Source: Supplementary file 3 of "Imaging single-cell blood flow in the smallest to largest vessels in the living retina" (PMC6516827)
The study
The authors use adaptive optics scanning light ophthalmoscopy in anaesthetised, normal C57BL/6J mice to image blood cells in retinal vessels without dye, and develop software to measure their speed automatically.

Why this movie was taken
It shows the software's output for one 25.3 µm first-generation arteriole near the optic disk, drawn over the raw data (near-infrared 796 nm backscatter). These are not ordinary pictures: one line crossing the vessel obliquely is scanned 15,000 times per second and the scans are stacked side by side. Vertical is position along the line; horizontal is time. Grey streaks are moving blood cells; a more vertical streak means a faster cell. Each coloured bar is the slope measured in one small analysis window; its colour gives absolute speed (jet scale, blue slow to red fast; no colour bar in the frames). Windows with weak signal have no bar. The recording covers about 1 s, about three heartbeats. Frames appear to be successive stretches of about 32 ms (inferred from image width).

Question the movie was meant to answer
What speeds are measured at different positions across the vessel and at different times, and do the bars follow the visible streaks?

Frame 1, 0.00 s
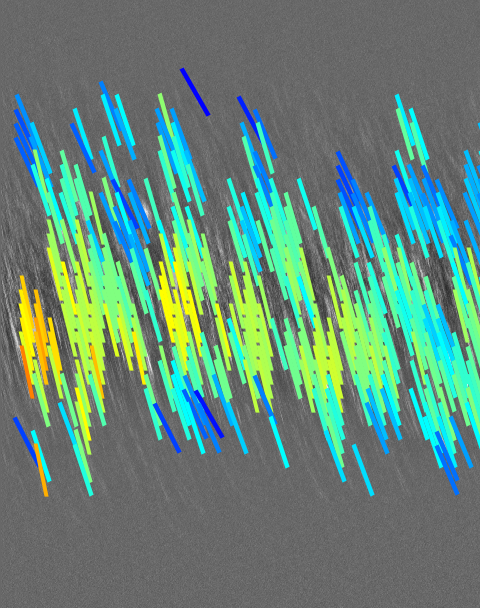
This first-generation retinal arteriole carries blood straight from the central retinal artery near the optic disk, driven by pressure that rises and falls with each heartbeat. Its cargo is mostly red cells, whose near-infrared backscatter makes the streaks here without dye. In vessels this size, flow is generally laminar: plasma and cells near the endothelium are held back by wall drag, while cells on the axis travel fastest, usually with a profile blunter than a parabola because red cells crowd the core. Smooth muscle sets the lumen diameter and so the resistance. The recording tests whether both patterns, across the lumen and through the cardiac cycle, can be read from individual cells.

At present, cells are moving forward across the whole measured lumen, since every slope leans the same way. Core cells have the steepest streaks and fastest readings; those toward both walls are slower. The core also slows over this stretch, from the highest speeds at its start to intermediate ones at its end, so the arteriole is probably leaving a systolic peak, though a tenth of a heartbeat cannot establish that. Bars largely parallel the visible streaks; an isolated fast reading near one wall, beside slow ones, is probably a fitting error.

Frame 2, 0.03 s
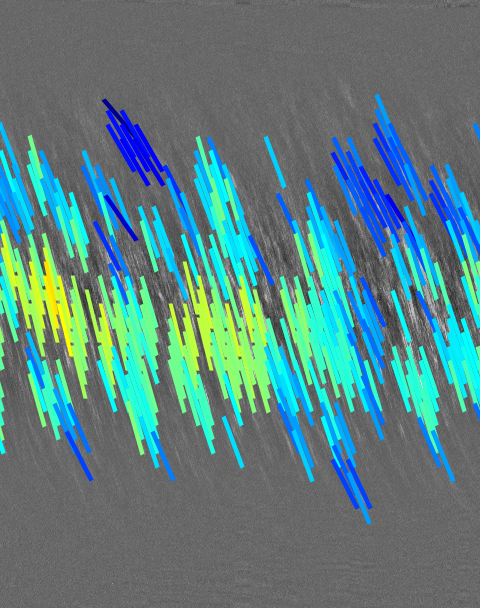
The arteriole's blood is still decelerating, now across most of the lumen. Core cells enter this stretch at upper-middle speeds, dip briefly, recover partway through, then settle into lower-middle readings by its end, with their streaks leaning further over. Cells nearer one wall fall to the slowest values seen so far, yet every slope keeps its direction, so flow remains forward. Because core and near-wall cells slow together while the core stays faster, the likely cause is falling driving pressure after systole, which supports the earlier reading. Smooth muscle constriction is a poor alternative, since it generally takes far longer than tens of milliseconds.

The decline is uneven: a small cluster of slow readings appears within the core late on, beside faster ones, and does not persist. It may reflect window-to-window scatter or locally slower cells. Where streaks are clear, the bars mostly follow them.

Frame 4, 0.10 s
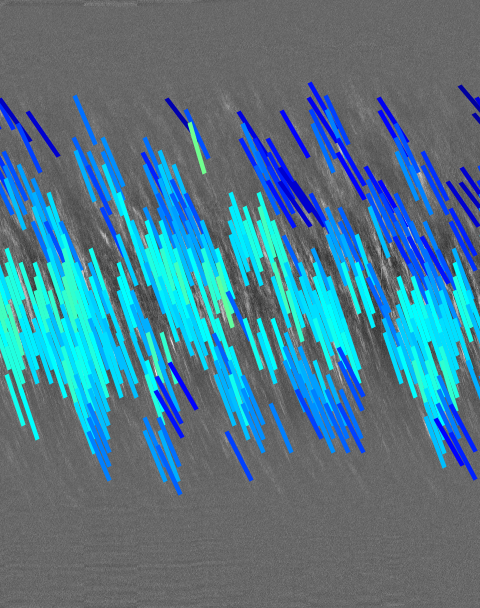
The arteriole's flow keeps falling, but more gradually than before. Core cells first regain middle speeds, so the lower-middle values that ended the last stretch were not yet a settled level. They then drift down, and now hold mostly lower-middle readings, with none of the high values seen early on. Cells near one wall slow most clearly, with more of the lowest readings and visibly more slanted streaks by the end, while the core remains faster.

Every slope still points forward, which fits the run-down from systole into diastole: elastic recoil of upstream arteries generally keeps blood moving into the retina between heartbeats. The brief recovery could be a small reflected pressure wave or measurement scatter; one beat cannot decide.

The slow layer looks broader on one side, but cells at matched distances from the fastest line differ by only about 1 mm/s or less. Backscatter from cells fades sooner toward the other wall, so its slow margin is probably just sampled less. One fast reading within the broader layer, among slow neighbours, is probably a misfit.

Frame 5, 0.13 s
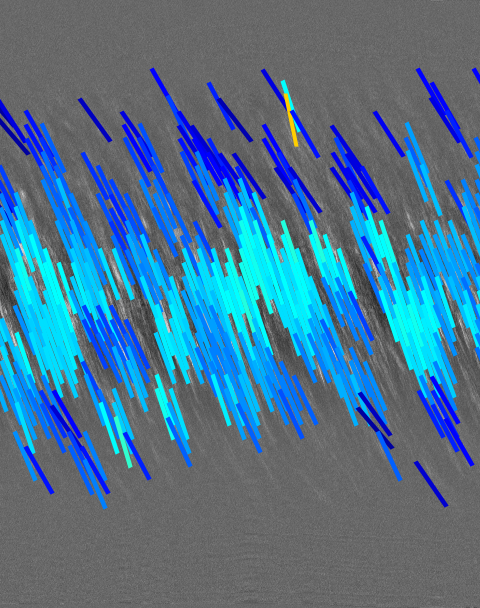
The arteriole's flow is levelling off as the beat runs down. Core cells have lost nearly all the middle speeds that lingered in the last stretch, yet they end this one at about the lower-middle values they began with. The steep part of the deceleration therefore seems to be over. This probably marks the approach to diastole, when pressure stored in stretched upstream arteries drains slowly and keeps every cell moving forward.

The cross-lumen gradient survives at this lower flow, with the slowest readings along both walls. Slow cells are again recorded further out on one side, but at matched distances from the core the two sides read within about 1 mm/s of each other. The broader layer therefore fits cells staying visible closer to that wall better than a skewed stream. Slower cells also appear beside faster ones within the core early on, then faster readings return, so this is not a sustained change in flow. The one very fast reading near a wall crosses slow neighbours and is almost certainly a misfit.

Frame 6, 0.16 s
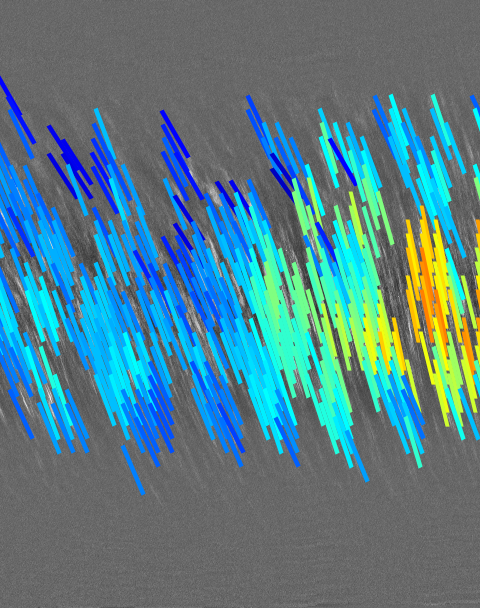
The arteriole now receives what is probably the next systolic pressure pulse. In the first half of this stretch its cells sink to a low point, with few core readings above lower-middle, so the decline I called levelling off had slightly further to go. Core cells then accelerate through middle speeds to high readings within roughly 10-15 ms, far faster than the preceding run-down. A quick rise and slow decay fit ventricular ejection followed by arterial recoil; smooth muscle relaxation would be too slow, and the stream of cells does not visibly widen.

Cells near both walls speed up too, but less, so the core-to-wall difference grows and shear on the endothelium probably rises. In vessels this small, viscosity dominates inertia, so the whole profile should follow pressure almost instantly. The raw streaks steepen along with the bars, supporting a real acceleration; a few slow readings among faster neighbours are probably misfits.

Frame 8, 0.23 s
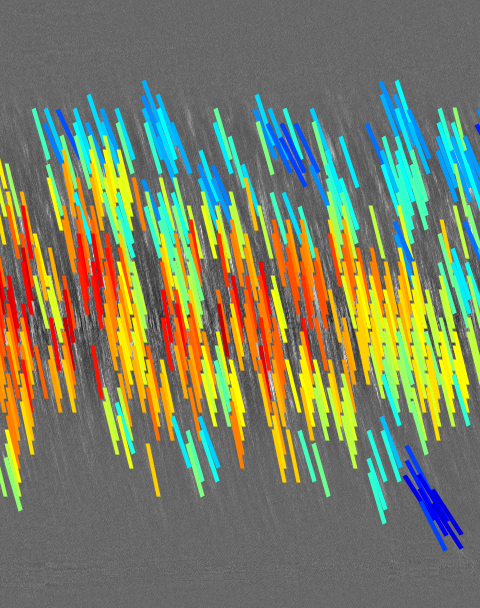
The arteriole reaches its systolic peak and starts down the far side. After the fast upstroke, core cells climbed more slowly, with small dips of a millimetre or two per second at upper-middle to high speeds, to the highest readings since the upstroke began. They hold these, with slower readings interspersed, for about the first two-thirds of this stretch before falling to upper-middle values. The rise was therefore longer than the 10-15 ms burst I described: roughly 45-50 ms from low point to peak, still shorter than the preceding run-down. Ventricular ejection probably drives it; the dips are no larger than the scatter between neighbouring windows.

Cells near the broader slow side remain at low to middle speeds while the core peaks, so the core-to-margin difference is larger than at low flow and wall shear has probably risen. Raw streaks are steep where readings are fast, but small angle errors there become large speed errors, so isolated extremes deserve caution.

Late on, a parallel cluster of very slow readings appears at the opposite wall, following one distinct slanted streak: probably one slow cell sampled by several windows; its type cannot be told.

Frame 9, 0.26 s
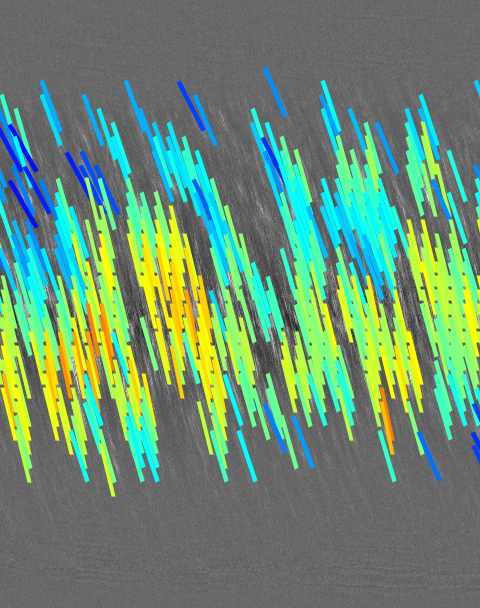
The arteriole has passed its systolic peak, and its core cells are losing speed as driving pressure probably falls after ejection. None of the highest readings remain. Core cells stay at middle to upper-middle speeds for nearly half this stretch, dip, then recover to about middle values and hold there. The descent is thus stepped, much like the run-down of the first beat. That repetition favours a pressure-driven cycle over a one-off disturbance, although the small dip could still be scatter.

Cells on the broader slow side do not simply follow the core. The slowest cluster there early, while later ones mostly read low to lower-middle, so the core-to-wall difference narrows. Pressure alone should slow all layers together; different cells crossing the line, perhaps at different depths, probably add this variation. Intermittent slow patches reaching into the core fit that too.

The very slow cluster at the opposite wall did not persist, consistent with a passing cell. Flow remains forward throughout.

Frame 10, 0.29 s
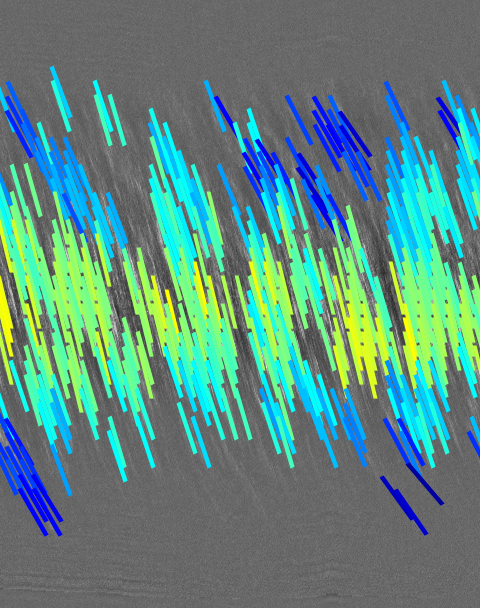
The arteriole's core flow has nearly stopped falling, though the beat is probably still running down. Its core cells dip from middle speeds to a lower-middle mix partway through, regain upper-middle readings late, and end near the middle. The highest core readings of the last stretch are gone, so any net slowing is slight, consistent with upstream arteries still discharging stored pressure.

Cells near the walls change more. On the broader slow side, a group lasting roughly 10 ms gives some of the lowest readings yet while the core holds or gains speed; faster cells then replace it. Falling pressure or constriction should slow the core too, so slower cells lying closer to the endothelium, or at another depth, are likelier.

Very slow cells also appear at the opposite wall, early and again late, on visibly more slanted streaks. This recurrence weakens my one-off passing-cell reading: a slow marginal layer is probably sampled only when cells there scatter enough light. Flow remains forward.

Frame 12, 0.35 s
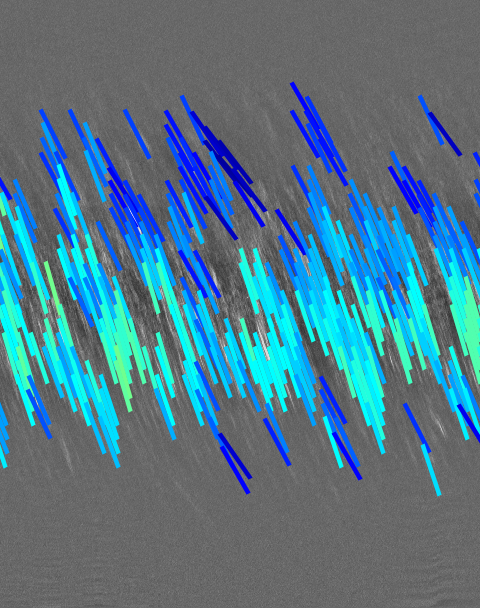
The arteriole's flow resumes its fall, so my remark that the core had nearly stopped slowing described a pause. Core cells first held middle speeds with a few brief upper-middle readings, then dropped to a lower-middle mix; the upper-middle readings are now gone. Marginal cells slow too: the lowest readings spread along the broader slow side and reach toward the core partway through, while slow readings recur at the opposite wall. Raw streaks lean further over with the bars, supporting a real deceleration.

Because all layers slow together, falling pressure in diastole is the likeliest cause, whereas the earlier wall-side changes needed different cells or depths to explain them. Core speeds then hold roughly steady, with a brief mid-stretch dip and partial recovery no larger than scatter. This resembles the first beat's run-down, and forward slopes throughout suggest that arterial recoil still drives blood into the retina. The core remains fastest. Speed falls away from it by similar amounts on both sides as far as cells can be followed, and they can be followed further on the broader slow side.

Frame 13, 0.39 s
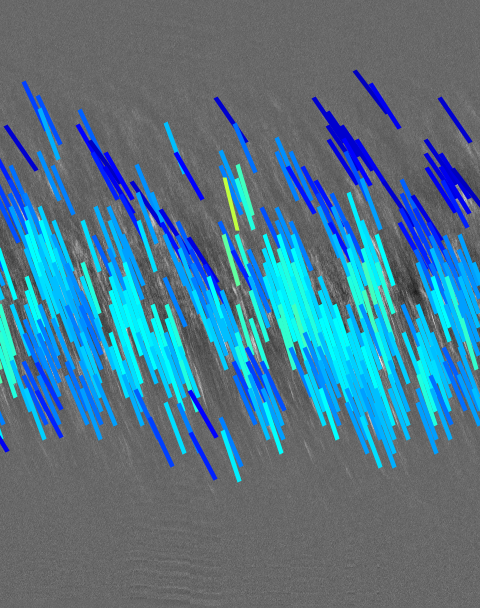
The arteriole's flow is settling onto a low plateau, with blood still moving forward through what is probably diastole. Core cells dip early, then return to lower-middle speeds; brief middle readings appear partway through and fade, so neither the dip nor the rebound marks a new trend. Compared with the previous stretch, the faster core readings are scarcer, but the further loss is small. Upstream arteries are probably still discharging stored pressure, and no second upstroke has begun.

Cells on the broader slow side give some of the lowest readings late on, on visibly slanted streaks, while the core beside them holds its speed. Falling pressure should slow both, so slow marginal cells or cells at another depth are again likelier. Few cells at the opposite margin give measurable streaks here, so whether that wall carries an equally slow layer cannot be told.

One distinctly fast reading in the slow layer stands apart from its slower neighbours and is probably a misfit. Elsewhere, bars mostly follow the streaks.

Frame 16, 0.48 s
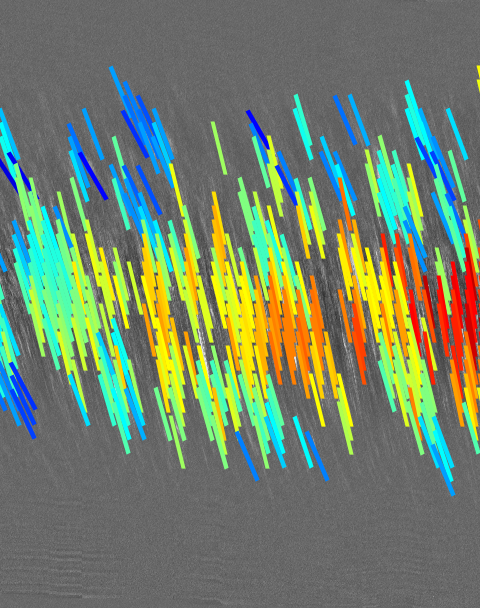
The arteriole receives another systolic pulse, after draining further than my "low plateau" suggested. Core cells drifted from lower-middle readings to their lowest of this beat, and the slowest marginal cells spread along the broader slow side, with flow still forward. The core then turned sharply, climbing through middle and upper-middle speeds to the highest readings at the end of this stretch, roughly 35 ms after the turn.

This upstroke begins about 0.3 s after the previous one, matching the roughly three beats expected in the recording. That recurrence strongly supports ventricular ejection as the driver, with arterial recoil sustaining flow between beats. The rise is steepest at first and then stepped, with a drop of about 2.5 mm/s for a few milliseconds before the final climb. The first upstroke had smaller dips earlier on, so these breaks do not share a fixed phase and probably reflect different cells crossing the line.

Marginal cells accelerate too but remain slower, so wall shear probably rises again. The streaks steepen with the bars. Isolated fast readings at the far margin are probably misfits, and the peak may still lie ahead.

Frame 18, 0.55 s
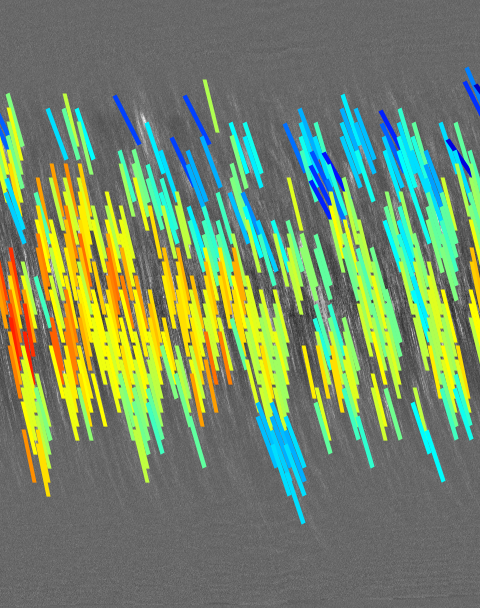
The arteriole passed this beat's systolic peak and is now slowing as driving pressure probably falls after ejection. The peak did lie ahead: core cells reached their highest readings about 10 ms after the previous stretch ended, so the rise took roughly 45 ms, close to the beat before. They stayed fast for about another 20 ms, then fell through upper-middle speeds to a middle and lower-middle mix, leaning further over in the raw streaks.

At the peak, fast readings spread briefly toward the broader slow side, but its outermost cells stayed slow, so endothelial shear there cannot be read simply from the core. Now the slow layer reaches inward again on that side while the core loses speed, narrowing the core-to-wall difference. A cluster of slow cells at the opposite wall again fits a marginal layer sampled intermittently. Flow remains forward; a few faster core readings at the very end are too brief to mark a rebound.

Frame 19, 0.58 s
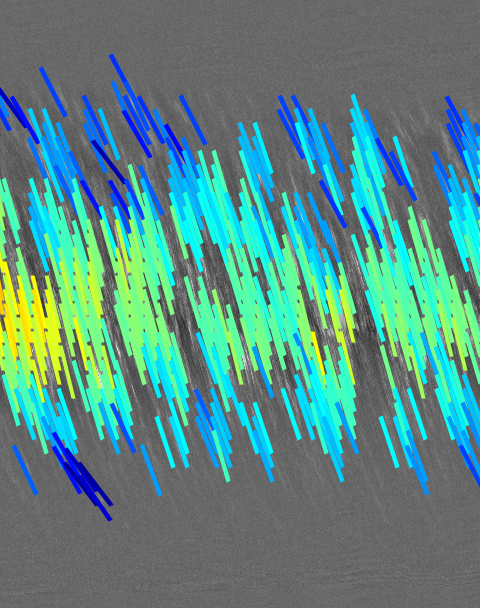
The arteriole's blood continues its run-down after systole, quickly at first and then hardly at all. Core cells enter at upper-middle speeds for about 4 ms, so the late faster readings I called too brief were part of a small rebound. They then fall within roughly 10 ms to lower-middle values and mostly hold there, on more slanted streaks. The previous beat also dipped and recovered roughly 90 ms into its course, and this one about 100 ms in. Averaged over some 35 beats of the longer recording of this vessel, however, the run-down falls smoothly with no rebound, so passing faster and slower cells are likelier than a reflected or valve-closure wave.

Cells near both walls are slowest early: a deep slow layer reaches inward on the broader side, and a very slow cluster crosses near the opposite wall. Both margins then read somewhat faster while the core holds, so different cells or depths again probably contribute, although slow readings return late. Flow stays forward, and the core remains fastest, consistent with arterial recoil now sustaining perfusion.

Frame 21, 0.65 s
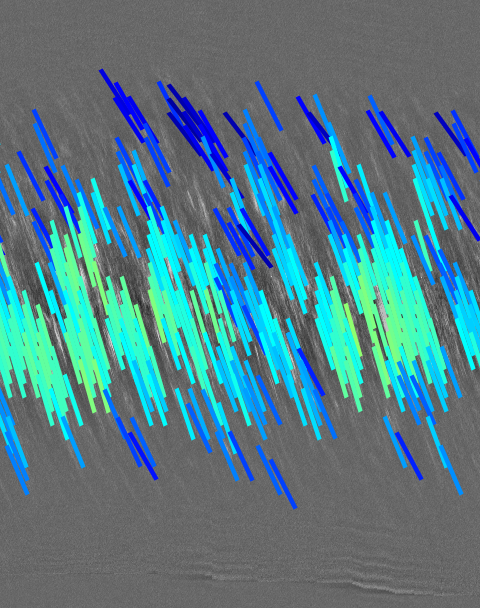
The arteriole continues a slow, uneven run-down through what is probably diastole, so the near-halt I described in the previous note was not the end of the decline. Core cells alternate between middle and lower-middle readings; the middle readings become scarcer, and the upper-middle ones of that stretch are gone. Partway through the latest stretch, slow readings cross much of the core on more slanted streaks, then middle readings return within about 10 ms. That swing is too brief to count as a new pulse, and different cells or depths could explain it.

Cells on the broader slow side slow more plainly, with clusters of the lowest readings on strongly slanted streaks, while the core stays faster. Falling pressure probably sets the gradual loss, and slow marginal cells add the patchiness.

Every slope remains forward, consistent with arterial recoil sustaining perfusion. No upstroke has begun, as expected if beats come about 0.3 s apart.

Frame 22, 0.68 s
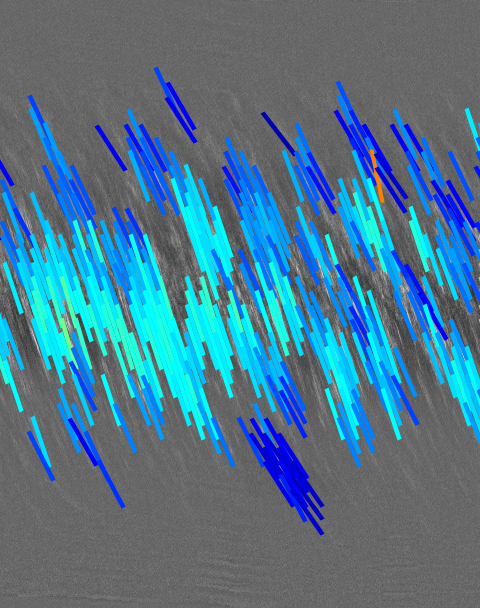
The arteriole's blood slows further, probably nearing the end of diastole, so the middle core readings that returned in the last stretch were only a brief recovery. Core cells show a few of those early, then mostly lower-middle speeds, with slower readings crossing the core in the second half on more slanted streaks. Core and broader slow side decline together, which favours falling pressure over a change in which cells are sampled.

Near the opposite wall, about a dozen overlapping windows agree on very slow speeds for roughly 5 ms, while the adjacent core stays faster. Such agreement makes a misfit unlikely; a slow marginal cell or small group held back by wall drag is likelier, although its type cannot be told.

The single very fast reading in the slow layer lies among slow, slanted neighbours and is almost certainly a misfit. Flow remains forward, consistent with arterial recoil still perfusing the retina, and no upstroke has begun.

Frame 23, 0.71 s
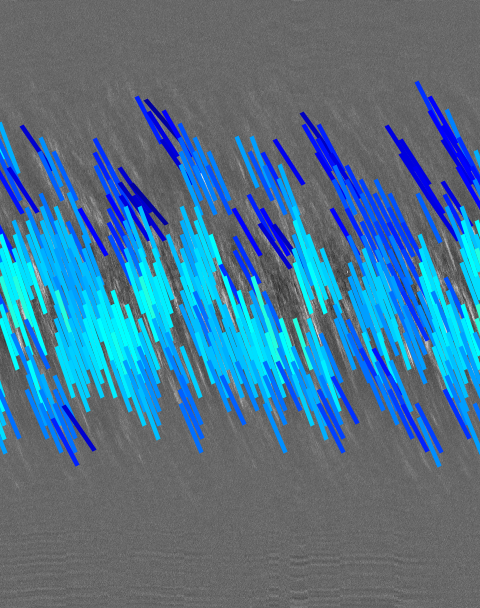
The arteriole's flow has almost levelled off at a low diastolic speed, as expected when upstream arteries have little stored pressure left to release. Core cells mostly hold lower-middle readings and the few middle ones are now rarer, so any further loss is slight. The slower core readings that ended the last stretch did not persist, so they were partly a passing patch rather than steady deceleration.

A similar patch recurs late here: for roughly 6 ms, slow readings extend from the broader slow side well into the core, on more slanted streaks, before faster core readings return. That is too brief for the cardiac cycle, so slower cells or a different sampling depth are likelier. The outermost cells on that side still give the lowest readings, while the dense slow cluster at the opposite wall has gone, fitting cells passing through.

Flow stays forward. The late core recovery reaches only earlier levels, so it does not yet show a third upstroke.

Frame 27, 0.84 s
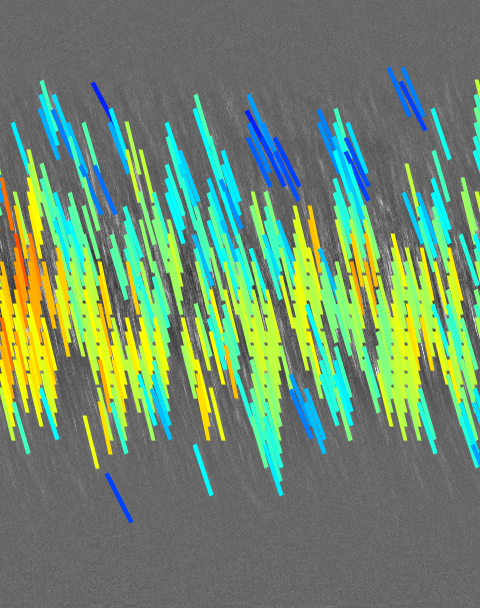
The arteriole receives its third systolic pulse, then begins to slow. Its cells first sagged a little further, with some of the lowest readings along the broader slow side and near the opposite wall, but flow never reversed. Core cells then jumped from lower-middle to high readings within about 10 ms, wavered at upper-middle to high speeds, and climbed again to this beat's highest, roughly 55-60 ms after the turn. Raw streaks steepened with the bars.

This upstroke comes a little under 0.3 s after the last, further supporting ventricular ejection as the driver. All three upstrokes now show a fast first stage, then a slower climb broken by brief drops of 2-3 mm/s. The drops come at different moments. Averaged over some 35 beats of the longer recording of this vessel, the two-stage rise remains but no dip does, so the drops are probably cell-to-cell scatter rather than a reflected wave.

Cells on the broader slow side sped up but mostly stayed well below the core, so the steep speed gradient persists at peak flow. The core has now dropped to about middle speeds, holding unevenly there well above its diastolic level, as driving pressure probably falls after ejection.

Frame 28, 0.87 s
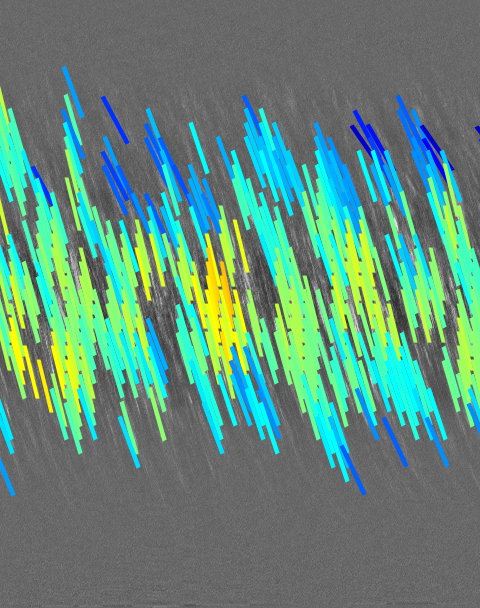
The arteriole continues its run-down after the third systolic peak, as driving pressure probably falls after ejection. Core cells enter at middle speeds with a few upper-middle readings, dip to a lower-middle mix, then jump to upper-middle readings for only about 3 ms. They then hold a middle to lower-middle mix, with the fastest readings gone. That brief recovery comes roughly 120 ms after the upstroke began, later than the recoveries of about 90 and 100 ms in the two earlier beats. With no common timing and so short a cluster, a few faster cells crossing the line are a better explanation than a reflected or valve-closure wave.

Cells at both margins slow more clearly. On the broader slow side, several neighbouring windows late on give some of the lowest readings, on strongly slanted streaks, and slow readings also multiply toward the opposite wall. The core beside them stays near middle speeds, so marginal cells held by wall drag, or differences in sampled depth, probably add to the falling pressure. Flow remains forward.

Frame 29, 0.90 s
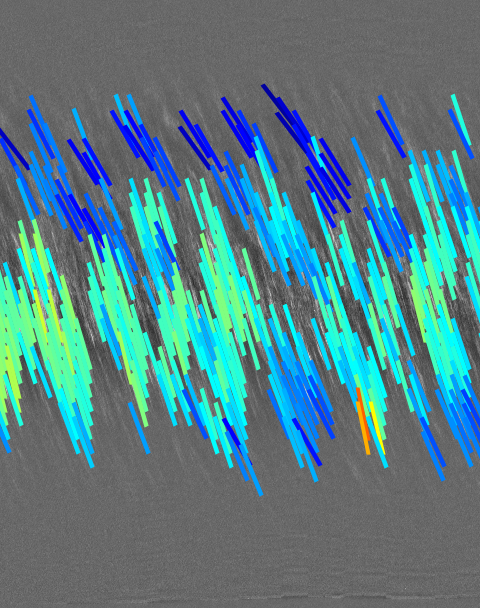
The arteriole's run-down deepens across the whole lumen, as expected while driving pressure probably falls toward diastole. Core cells enter at middle speeds and lose most of those readings over roughly 20 ms, reaching a lower-middle mix on more slanted streaks. A partial return to middle readings at the end stays below the starting level, so it is not a new pulse.

Cells on the broader slow side give some of the lowest readings of this beat for about two-thirds of the stretch, in many agreeing windows, so a deep marginal layer is real rather than misfitted. About two-thirds through, a slow group also crosses near the opposite wall for some 4 ms, followed by faster cells, again suggesting passing marginal cells. Both margins slowing with the core favours pressure as the main cause, with cell-to-cell or depth differences adding patchiness.

The few very fast readings near that opposite wall sit among much slower neighbours and are probably misfits. Flow remains forward, consistent with arterial recoil.

